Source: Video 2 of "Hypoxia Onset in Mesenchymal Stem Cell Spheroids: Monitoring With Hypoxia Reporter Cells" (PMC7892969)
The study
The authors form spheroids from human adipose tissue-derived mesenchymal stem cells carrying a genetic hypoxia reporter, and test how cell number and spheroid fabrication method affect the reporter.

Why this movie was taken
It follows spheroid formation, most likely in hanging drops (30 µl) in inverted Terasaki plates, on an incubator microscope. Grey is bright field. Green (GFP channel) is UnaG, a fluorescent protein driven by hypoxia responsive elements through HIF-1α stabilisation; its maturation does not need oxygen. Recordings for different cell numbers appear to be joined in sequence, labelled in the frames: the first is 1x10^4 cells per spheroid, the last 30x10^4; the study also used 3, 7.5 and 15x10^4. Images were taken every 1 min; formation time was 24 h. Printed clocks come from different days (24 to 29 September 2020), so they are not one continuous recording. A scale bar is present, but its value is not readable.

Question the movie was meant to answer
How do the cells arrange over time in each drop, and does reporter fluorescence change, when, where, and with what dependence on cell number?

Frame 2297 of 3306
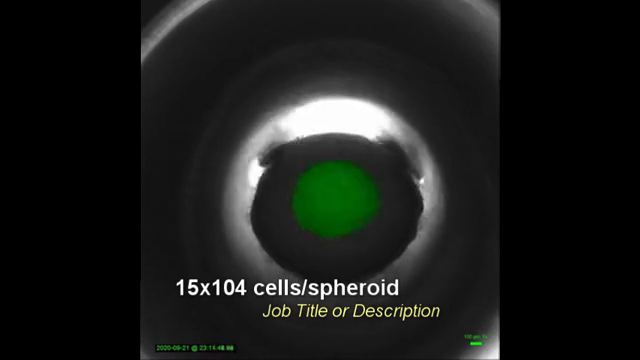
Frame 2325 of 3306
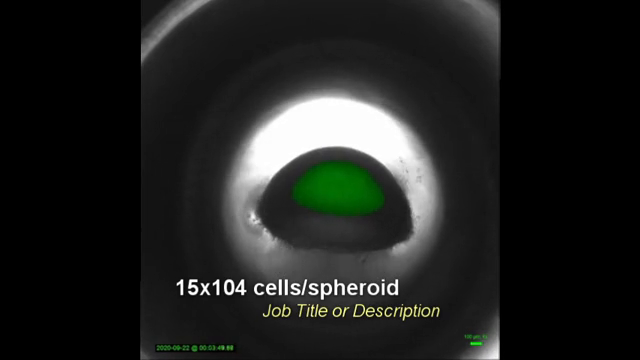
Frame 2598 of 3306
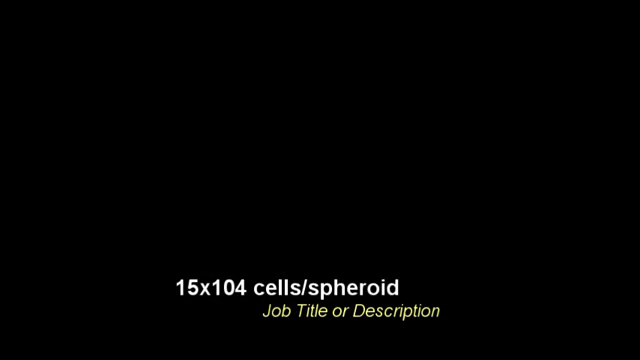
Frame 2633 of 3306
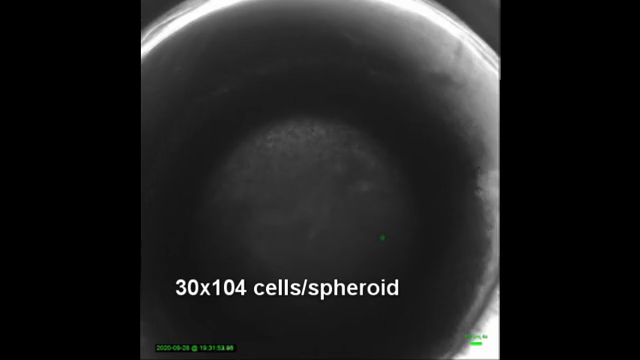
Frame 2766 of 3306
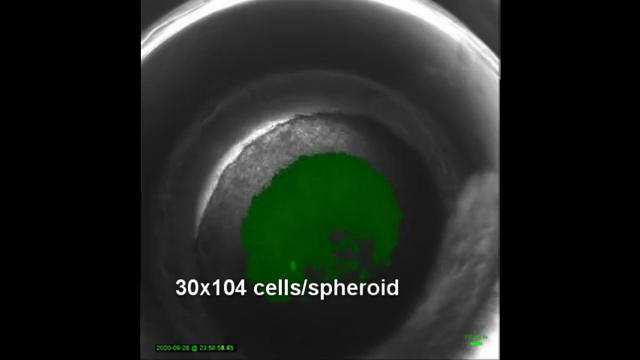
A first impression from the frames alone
Disc snaps into a cup-like dome that later closes, as in buckling of a contractile sheet. Seen: a broad disc develops ragged shoulders with a flattened edge, then appears as a dome with a flat base. A paler band lies between the UnaG core and the base at frame 2325. The base later rounds and the tissue is nearly spherical by frame 2571, with a notch reported in the core's basal edge. Inference: a sheet with a contracting rim could store tension and snap into a bowl, whose mouth then closes and leaves an internal seam or lumen. That is a different route to a spheroid from even shrinkage, and could trap medium or place former surface cells inside. A simple tip to a side view is the main alternative.

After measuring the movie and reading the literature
Cell cap loses its edge and tips over
In one of five hanging drops, a broad cap of 150,000 stem cells changed within about 20 minutes from a disc to a half-moon outline, which fits a curved cap coming loose on one side, tipping and shrinking back, while its later rounding falls partly in a recording gap of about three hours.

The first reader saw a disc of 150,000 stem cells become a flat-based dome and suggested that a contracting sheet snapped into a bowl that later closed. The sudden change is real, but it is one event in one of five drops and is absent from the two other movies sampled. The tests that would settle its geometry, a side view or a section, do not exist, and my direct fit of a tilt angle failed.

What is seen: between about 23:03 and 23:25 the outline changes far more than at any time after the segment's opening, while the surroundings stay steady and the clock runs on. Images arrive every 11 minutes, so a true snap cannot be resolved. The upper margin flattens first and leaves a ragged tag at each end; the tags then lie on the flanks, and the lower arc straightens. The hypoxic core keeps its width but loses a third of its height and moves towards the smooth pole.

A curved cap, freed on one side and turning towards edge-on, fits these signs. A rigid turn alone does not: the body's width was shrinking by about 2 pixels per six frames, shrank by about 5 during the event, then slowed again. Some recoil, perhaps of stored tension, must accompany the turn. That part of the first reader's idea stays open; its cause is untested. That the cap was curved beforehand is my inference from the shape of a hanging drop. In the 300,000-cell drop one bright spot travels round with the tissue, which shows that tissue can turn there, though not that it tips on edge.

The bowl and its closure are weaker. The pale band brightens at the event, but the disc's centre was already paler than its rim. The base bulges slowly until frame 2527; the round form and the core notch then first appear after about three hours without images, and the notch fades within about two hours. No cavity is shown. A rough volume estimate allows a mostly solid dome, but rests on an assumed depth.

The paper uses this video for the time of reporter onset; its figures give the 24-hour end state, diameters and oxygen, with nothing on shape in time. Contraction of mesenchymal stem cell sheets into spheroids is known, as is edge curling. What remains new is a single instance of one-sided release and reorientation in a hanging drop. Its practical message is a caution: in this drop, apparent core size changed abruptly as the tissue changed shape and, probably, turned.

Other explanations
1. Recoil or folding alone, without much turning (about 20%). For: faster width loss, flattened margin at 2299. Against: core compressed in one axis while its width is kept; progressive straightening of the lower arc.
2. Snap of a contractile sheet into a hollow bowl whose mouth closes with a seam (about 10%). For: tension seems to be released, pale band brightens, one-off event, brief notch. Against: 22 min to 1.5 h at 11-min sampling; pale centre existed earlier; notch appears only after a 3-h gap and fades over about 2 h; no cavity shown.
3. Splice or handling at 2299-2305 (about 5%). Against: clock continuous and surroundings steady. The sudden step at 2527-2533, by contrast, is a gap in recording.

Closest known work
Nearest: PMC8052426 (opened). MSC sheets in acoustic levitation contract into spheroids over about 10-12 h, seen from the side; same cell class and sheet-to-spheroid route, no tilt or dome reported in the passages read. PMC11527855 (opened): sheets on curved parafilm; 100,000-cell sheets curl at the edges after 48 h and become spheroids; similar scale, slower. PMC5931581 (opened): detached HCT-116 sheets curl inward to a closed shape within 24 h with dispase and shaking; closest to mouth closure. PMC6018151 (opened): cell-free contracting actomyosin sheets buckle with folds at the periphery; different geometry. Left as new: one instance of one-sided release with reorientation in a hanging drop. Searches gave no match, which is weak evidence of absence.

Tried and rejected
Rigid tilt alone: rejected, since width loss rises from about 2 to about 5 px per 6 frames. Rim-ellipse tilt angle: failed, because the lower edge in 2293-2317 merges with caption and meniscus shadow; the late half-moon also gave no reliable angle. In a check the rim-band readings before 2305 and from 2341 on are caption or core-edge minima and are not used. Spot tracking at 30x10^4 after frame 2779: brightest pixel jumps, not used. Green intensity as depth cue and transmitted light as cavity test: overlay thresholded and opaque, illumination oblique and saturated. Only every sixth frame could be checked.

